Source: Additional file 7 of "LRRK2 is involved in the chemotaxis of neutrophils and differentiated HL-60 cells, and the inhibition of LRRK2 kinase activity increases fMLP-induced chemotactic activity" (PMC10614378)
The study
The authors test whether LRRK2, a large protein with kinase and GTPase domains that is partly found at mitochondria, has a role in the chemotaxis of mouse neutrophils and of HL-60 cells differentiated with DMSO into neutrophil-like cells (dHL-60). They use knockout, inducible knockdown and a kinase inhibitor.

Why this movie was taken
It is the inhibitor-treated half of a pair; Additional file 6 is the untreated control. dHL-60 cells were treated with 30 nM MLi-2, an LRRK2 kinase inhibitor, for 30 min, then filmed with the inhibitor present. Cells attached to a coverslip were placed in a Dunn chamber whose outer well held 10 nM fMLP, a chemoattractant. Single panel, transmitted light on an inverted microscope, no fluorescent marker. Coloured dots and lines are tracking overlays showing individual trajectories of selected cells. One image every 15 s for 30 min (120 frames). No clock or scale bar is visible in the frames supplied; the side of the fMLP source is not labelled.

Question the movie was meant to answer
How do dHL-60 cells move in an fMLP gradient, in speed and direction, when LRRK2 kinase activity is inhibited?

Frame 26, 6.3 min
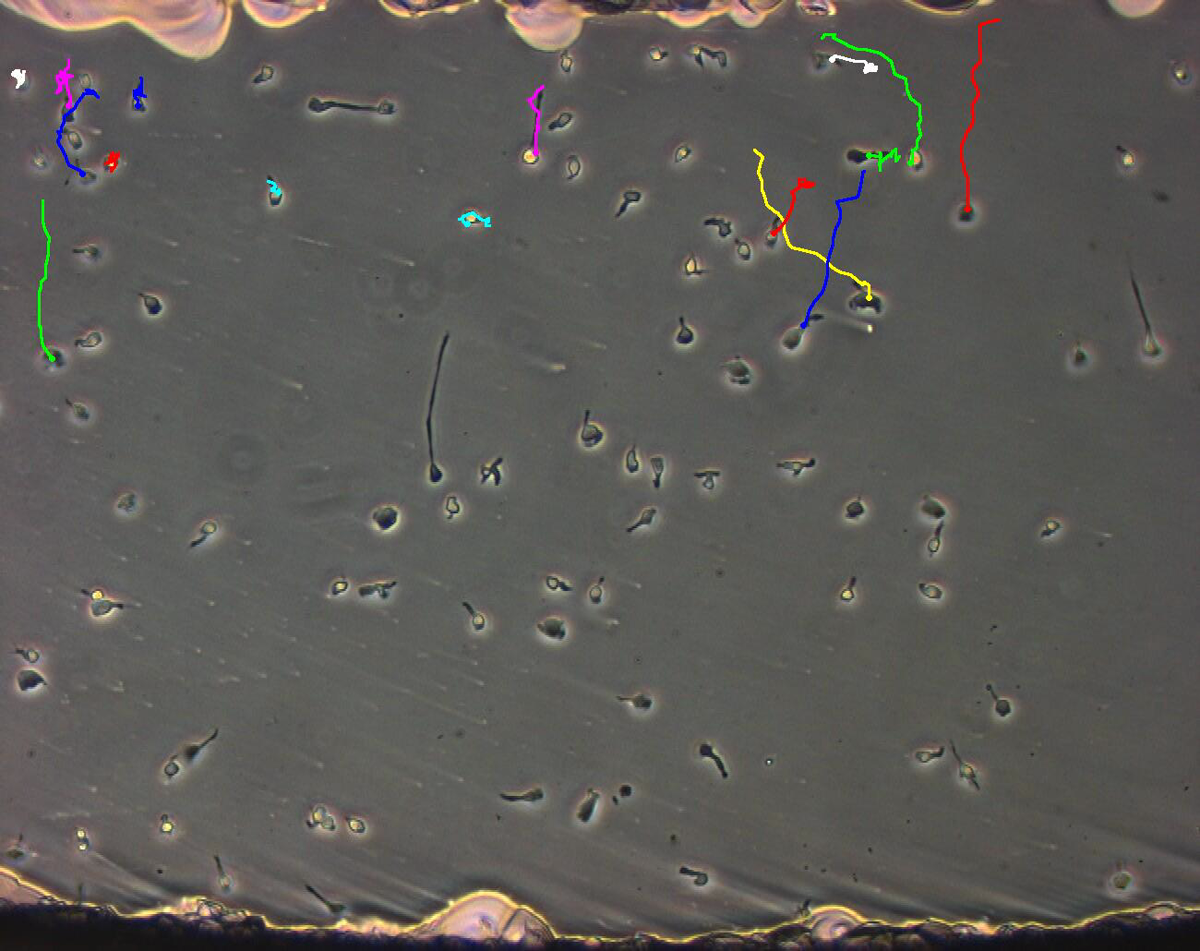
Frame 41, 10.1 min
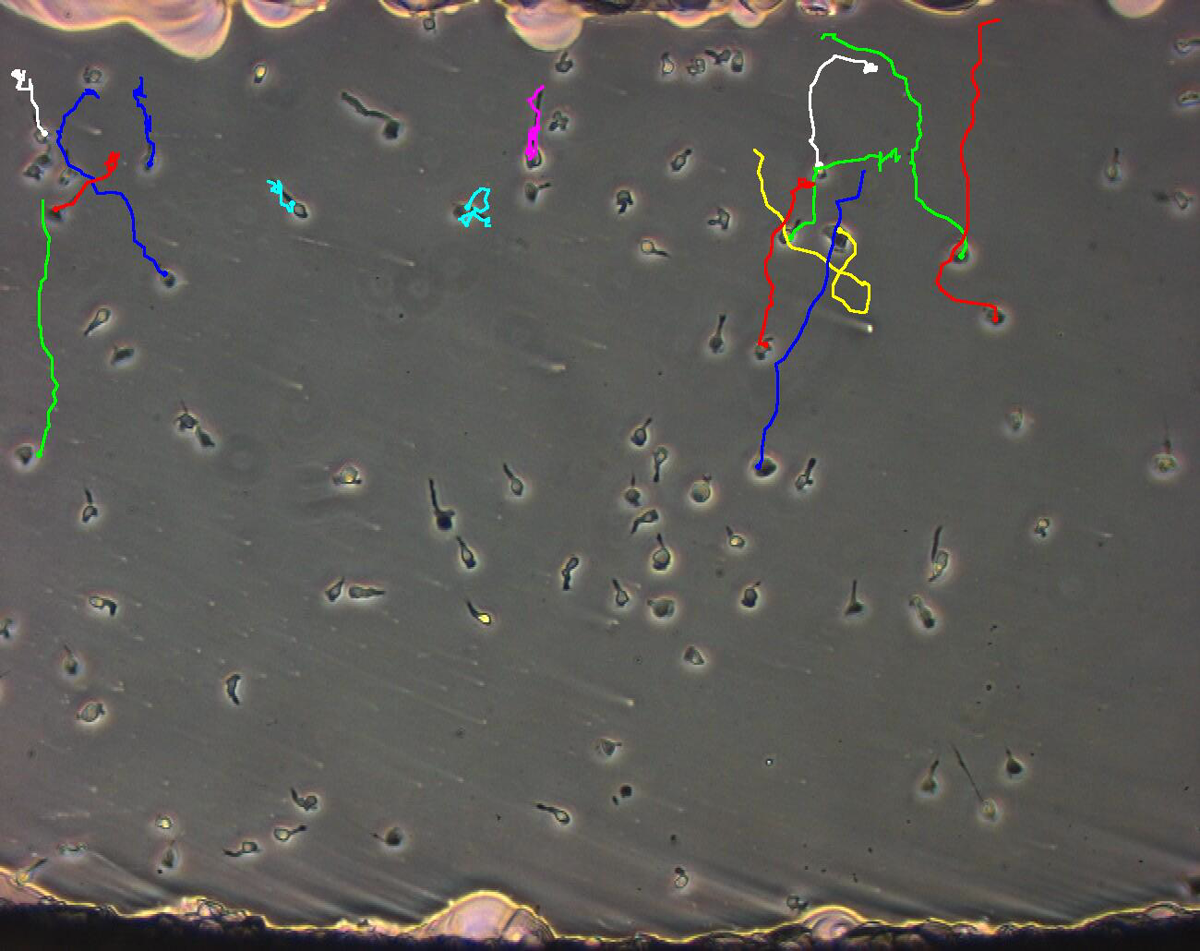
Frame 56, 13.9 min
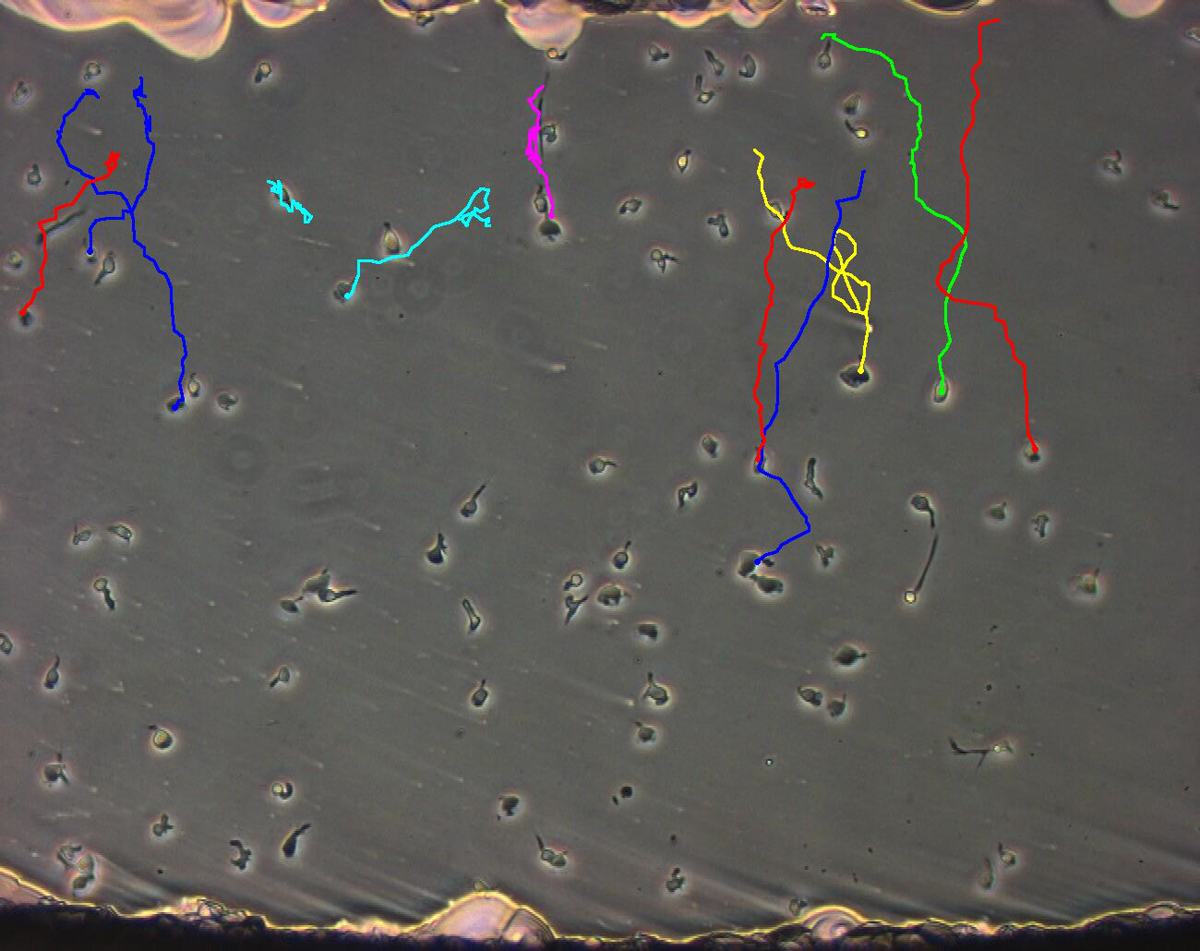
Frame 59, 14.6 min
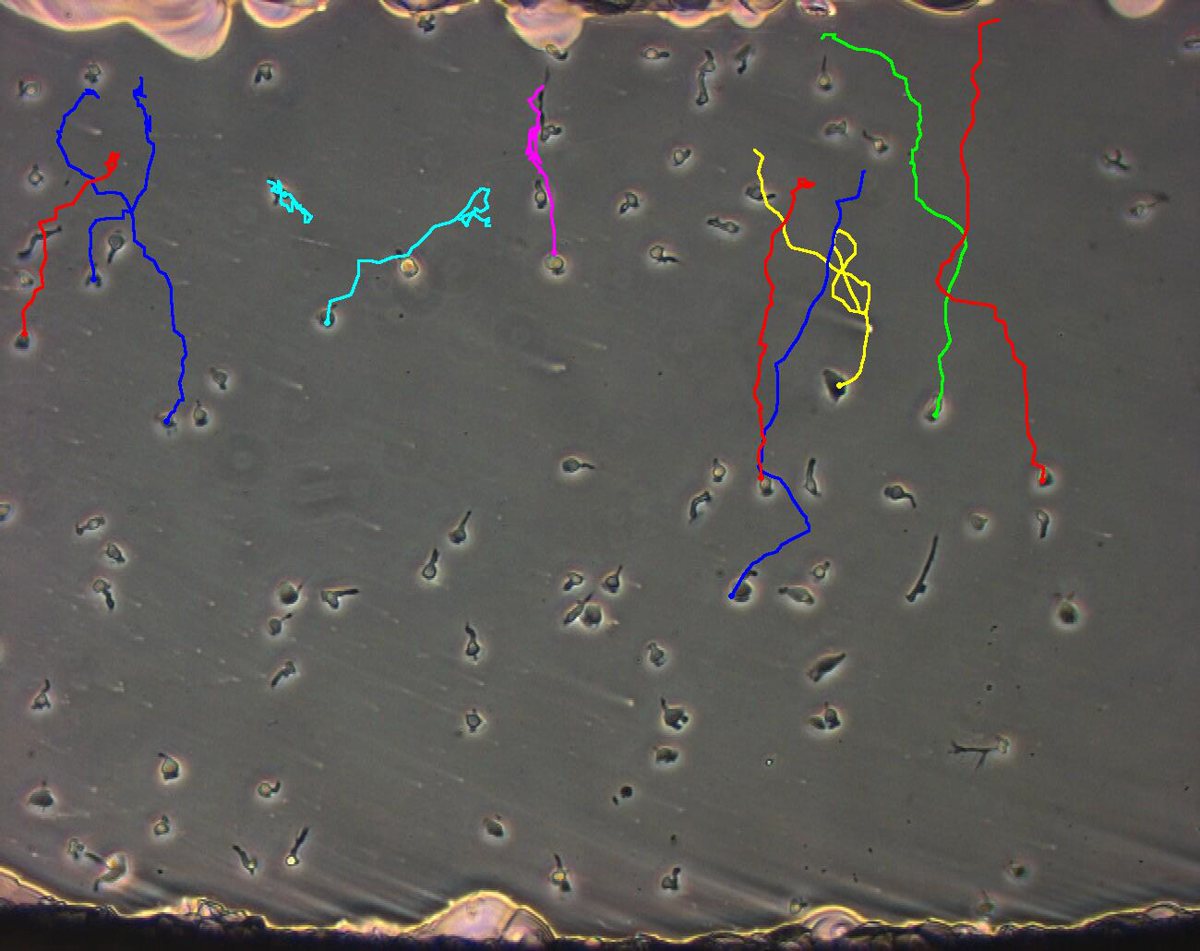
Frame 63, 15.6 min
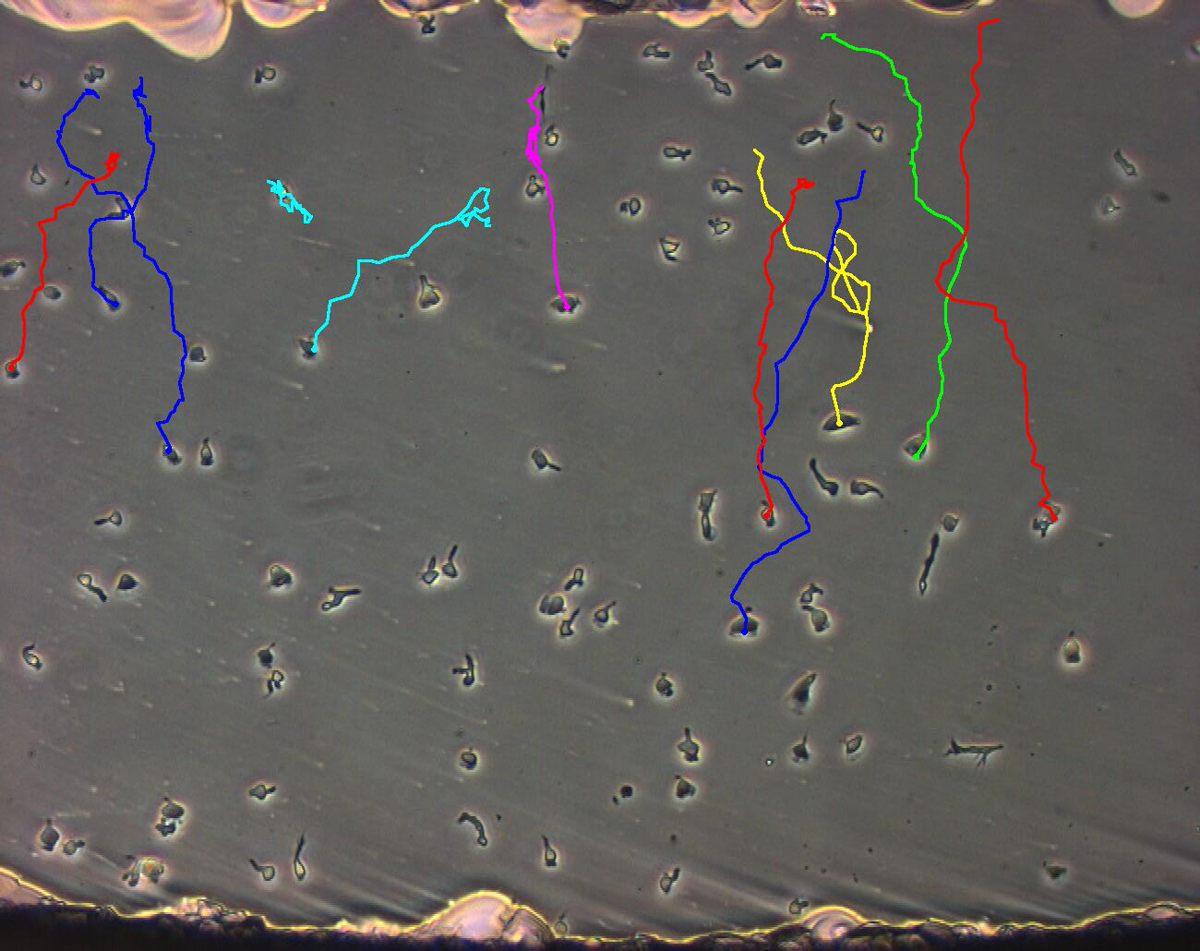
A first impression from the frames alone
Several untracked cells stay at nearly fixed positions for most of the movie while remodelling continuously. From about 5 min to 30 min, at least three untracked cells keep nearly the same arrangement, and by 20-30 min a fourth sits close by. Their outlines and tails change in most frames, so they are active and not dead or stuck debris. Tracked cells a few body lengths away cross most of the bridge in the same period. The notes treat slowness mainly as a pause, but these cells appear to protrude without moving at all. That suggests protrusion uncoupled from net traction, an anchored rear, or a poorly differentiated or fMLP-insensitive subset. It also means hand-picked tracks do not describe the population. Identity over time is inferred from constant positions between sampled frames.

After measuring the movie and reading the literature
Some wriggling white blood cells never travel
In a dish where most neutrophil-like cells crawl towards a chemical signal, four neighbouring cells kept changing shape for most of half an hour without getting anywhere, and about as many such cells appear without the drug, as expected for a cell type already known to include many non-travellers.

What cannot be tested comes first: the movies carry no adhesion, receptor or polarity marker, so why these cells stay is open.

That they stay is clear. All four picked cells remain in their group, two of them followed securely. A and B end 6 and 11 px from their starting points after 30 min although their centroids wander about 250 px in total; travelling cells step about 8 px every frame. Drift is below 1 px. C and D touch and could be exchanged, and a passer-by covers B for a few frames.

They are active. Their image change from frame to frame matches 28 travelling cells and exceeds one fixed speck. Across the field, 24 of 28 measurable confined windows reach the lower range of the movers, and 18 of 20 in the untreated control. A blunter mask measure with a fixed cut-off had called only 4 of 34 and 3 of 34 active, but it placed most movers below the cut-off too.

The inhibitor is not the visible cause. Confined cells make up 17 of 56 usable tracks with MLi-2 and 16 of 60 without, and all five other movies contain them. These shares are inflated because fast cells break tracks, and each movie is one dish. A small drug effect is not excluded.

Is it a fixed subset or a passing state? The evidence is mixed. One control cell tracked by the authors migrates and then wriggles on one spot to the end, and D arrives before settling. Yet over successive 10-min windows, staying cells mostly went on staying: 9 and 8 cases, with 2 and 0 changes to moving. A tail knob looks fixed in D, but the dark part is not clearly steadier than the centre in any cell.

The paper filters out cells that migrate 20 um or less in 20 min and Fig. 5 shows only the means of selected cells. So the reader is right that tracks do not describe the population, and it is a stated rule. The nearest papers opened already report about 70% non-mobile dHL-60 on a surface (PMC9054779) and 39% migrating to fMLP in channels (PMC7804120).

Verdict: a true observation of known variability, seen with and without the drug. What remains is a small measurement: non-travellers here remodel about as much as travellers.

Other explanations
1. Anchored rear, about 35% as the reason for some cells. For: tail knob of D fixed while the body swings, frames 66-80 (1 cell, by eye); 1 long-tailed cell tracked by the authors looks tethered. Against: in A and B the dark part is hardly steadier than the centroid (sd 2.5/2.7 v 2.8/3.4 px; 3.5/5.3 v 4.1/5.9), and in C and D it is not steadier overall.

2. Competing fronts or unstable polarity, about 40%. For: forked and curled outlines; long-axis tip turns 29-50 degrees per frame in 4/4 cells. Against: the same turning was not measured in movers, tip directions keep some preference (resultant 0.40-0.56), and no front marker.

3. Lasting poorly differentiated or fMLP-insensitive subset, about 25%. For: A stays 30 min; in consecutive 10-min windows stay-to-stay occurred 9 times (MLi-2) and 8 (control), against stay-to-move 2 and 0. Against: D and 1 control cell arrived before staying. No CD11b or FPR1 data.

4. MLi-2 effect, about 5%: 17/56 v 16/60 tracks; one dish each cannot exclude a small effect.

5. Dead cells, debris or stage artefact, under 2%: remodelling like movers, drift at most 0.6 px.

6. Cells taking turns: about 5% for A, 15% for B, up to 25% for C/D exchange.

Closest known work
Nearest, opened: PMC9054779 (passages). Adherent dHL-60: about 70% 'either remained in place or migrated very little', called non-mobile. Same: large non-travelling share on a 2D surface. Differs: heat gradient, no fMLP; the passages seen do not describe remodelling.

PMC7804120, opened (passages): 39% of DMSO-dHL-60 migrated in fMLP v 65% of primary neutrophils; 18.5% showed arrest. Same: cell, DMSO, attractant. Differs: tapered channels, where arrest means trapped.

Not opened, abstract openings only: PMC3808352 (filamin-A-null neutrophils polarise but fail to retract the rear); PMC9630475 (uropod retraction defect in infected neutrophils); PMC10553818 (polarity locking and re-orientation in HL-60).

Left as new: only a measure that non-travellers in this assay remodel about as much as travellers, with or without MLi-2.

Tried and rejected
Temporal-median background, which can hide stationary cells, replaced. Halo-including mask measure with a 0.2 cut-off: too blunt, and read literally against the claim (4/34 and 3/34 active); replaced by aligned image difference with the movers as reference. First seeded tracking let C and D collapse onto one cell; repaired with by-eye resets. The static mark in a check was at transposed coordinates and is discarded; 2 of 3 static controls in a check failed. Fixed-pixel occupancy of 1.0 in A and B is not proof of anchoring, as any cell confined within its own radius gives it. Starting-half preference: not found in this movie, 29% upper v 34% lower. Control movie runs that crashed were repeated. Automatic state changes were not used, because identity swaps contaminate them.

